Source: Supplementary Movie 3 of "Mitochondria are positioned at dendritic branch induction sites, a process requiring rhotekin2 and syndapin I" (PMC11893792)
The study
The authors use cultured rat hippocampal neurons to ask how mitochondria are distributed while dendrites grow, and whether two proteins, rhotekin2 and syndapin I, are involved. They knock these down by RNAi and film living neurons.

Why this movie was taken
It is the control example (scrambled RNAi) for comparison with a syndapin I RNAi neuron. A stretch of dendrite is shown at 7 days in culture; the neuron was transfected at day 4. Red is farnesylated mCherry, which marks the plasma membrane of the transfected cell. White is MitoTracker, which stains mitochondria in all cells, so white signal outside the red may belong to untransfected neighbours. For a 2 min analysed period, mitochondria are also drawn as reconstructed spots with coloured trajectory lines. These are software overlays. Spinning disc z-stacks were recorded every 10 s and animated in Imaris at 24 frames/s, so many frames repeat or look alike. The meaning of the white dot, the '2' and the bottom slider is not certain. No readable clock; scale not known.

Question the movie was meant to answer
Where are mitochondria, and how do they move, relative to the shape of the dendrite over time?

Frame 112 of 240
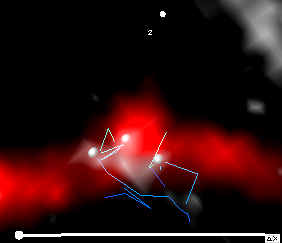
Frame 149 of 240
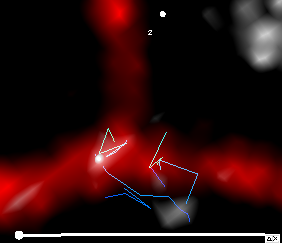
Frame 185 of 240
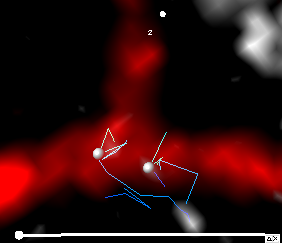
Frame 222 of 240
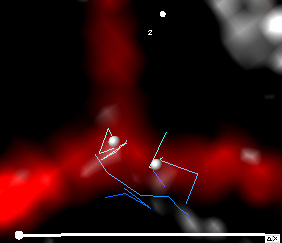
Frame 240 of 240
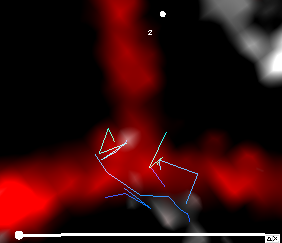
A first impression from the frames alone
The two root mitochondria move together along the branch axis, which suggests one shared mechanical motion rather than two independent tethers. Seen: whenever both root mitochondria are tracked in consecutive stacks (112 to 130, 171 to 185, 185 to 205, 205 to 222), both shift in the same sense along the branch axis: inward, inward, outward, inward. Across the gap from 130 to 171 both shift outward. Their motion along the shaft is less consistent. The notes read the short reversals as separate confinement by tethers or opposed motors. Inference: much of it may instead be the whole root being pulled out and relaxing as the branch tugs, with mitochondria carried passively. Stage or focus shift is a rival: from 112 to 130 the MitoTracker patch outside the shaft moves the same way, but from 171 to 185 it moves clearly less than the mitochondrion at the corner opposite the original root one. There are only five comparisons, so agreement by chance is possible.

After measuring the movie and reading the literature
Two mitochondria in step, probably by chance
In one movie, two tracking markers beside a new dendrite branch stepped in the same direction in 5 of 5 comparisons, but the lower edge of the dendrite did not follow and shuffled positions give the same agreement 8.5% of the time, so a shared pull on the branch root is not shown.

What could not be tested comes first. Registration of raw stacks and replication across branches are not possible: raw data are absent, no object in view is a stable landmark, and none of three other movies has a usable pair. Everything below concerns one pair in one movie.

The observation stands as written. Frames 112-222 contain seven recorded stacks. In the five comparisons with spheres on both sides, both step the same way along the branch (5 of 5). The correlation is weak (r = 0.67, p = 0.21), separation ranges from 37 to 62 px, and agreement along the shaft is 3 of 5. Because both tracks zigzag, shuffled positions match 5 of 5 in 8.5% of orders. A second left sphere at 112, if chosen, removes one agreement.

The interpretation, that the root is pulled out and relaxes with its mitochondria, is not supported. The lower edge under the left mitochondrion shifts at most 4 px per step and opposite to the sphere in 5 of 5. The registered root agrees in 3 of 5 and the whole shaft in 2 of 5. These measures do detect motion when it is there: the shaft rises from 210 to 151 before branching, and an imposed shift is recovered within 1 px.

On the left, the stained body is nearly still in 2 of 4 measurable comparisons while the sphere hops. On the right, the sphere rests on dim or tiny patches in three stacks and is missing in another, so identity switches are possible but not proven. Movie 1 also shows a spot hopping over an almost still shaft.

Several measurements go against this reading. The stained bodies agree in 3 of 4, and in the last two steps they move alike (-15/-12 and +19/+18), so not everything is marker jitter. The right membrane shoulder moves with the spheres in 4 of 5, though a neighbouring strip gives 3 of 5 and the left shoulder 1 of 5. The consistent opposite motion of the lower left edge is unexplained.

In the source paper, paired motion was not found in the text passages, Figs 4, 6, 7 and 9 or Supp. Figs 13-14; Figs 1-3, 5 and 8 were not opened as images. Its peer review already raises spot shifts as a source of random movement; the authors disagreed. The nearest opened paper shows mitochondria moving sideways with microtubules in melanophores; docked mitochondria also mark bulk movement in axons.

Conclusion: agreement of markers is seen; its cause is untested. Chance is the most likely reading, at about 60%. A local membrane flare or an unseen internal carrier remains possible.

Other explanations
1. Whole root pulled out and relaxing, mitochondria passive (first reader's): about 8%. Against: points 1-2 above. Right lower edge agrees in 3 of 5 (threshold 50, steps up to about 5 px) or 2 of 5 (threshold 80, steps up to 14 px): unstable.
2. Local flare of the upper right membrane, carrying the right mitochondrion and perhaps the left: about 15%. For: shoulder agrees in sign 4 of 5. Against: fails at 185 to 204; at x 165-180 (threshold 60) only 3 of 5; left shoulder only 1 of 5; the shoulder also changes because the branch base slides along the shaft.
3. Stage or focus shift: about 4%. Against: whole-shaft dy only -4 to +5 px. A focus change is not directly tested; neighbour fits ran to or near the search limit.
4. An internal cytoskeletal element moving both without the membrane: about 8%. Untested.
5. Other: about 5%.

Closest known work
Nearest: PMC10008531 (opened): in Xenopus melanophores, transverse motion of mitochondria correlates strongly with neighbouring microtubules. Same idea of passive mechanical carriage; there the carrier was tracked, here the lower shaft edge does not follow and no cytoskeleton is labelled.
PMC3823856 (opened): docked mitochondria advance as markers of bulk cytoskeletal translocation in axons; slow, directed and along the axon.
PMC11893792 (opened; source): lower mobility at branch sites, read as tethering; single tracks only.
PMC4749546 (abstract opening only): dendritic mitochondria become stable at branch points in maturing retina.
Left as new: only an unproven 5-step agreement in one pair.

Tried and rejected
Neighbour mass at upper right as fiducial: fits ran to or near the search limits. Lower-right patch: splits, vanishes at 204. Flank centroids: left moves up to 15 px per step and agrees with the left sphere in 1 of 5, right up to 11 px and agrees in 3 of 5; the left one is disturbed by a saturated swelling entering. First phase correlation failed on a library argument, replaced with a known-shift control. First spot listing of the other movies swamped by interface graphics, redone in boxes. Literature searches gave no paired-mitochondria result at dendrite branches. My first draft said the left stained body was nearly still in three of the five steps; the data give 2 of 4 measurable, so this was corrected.

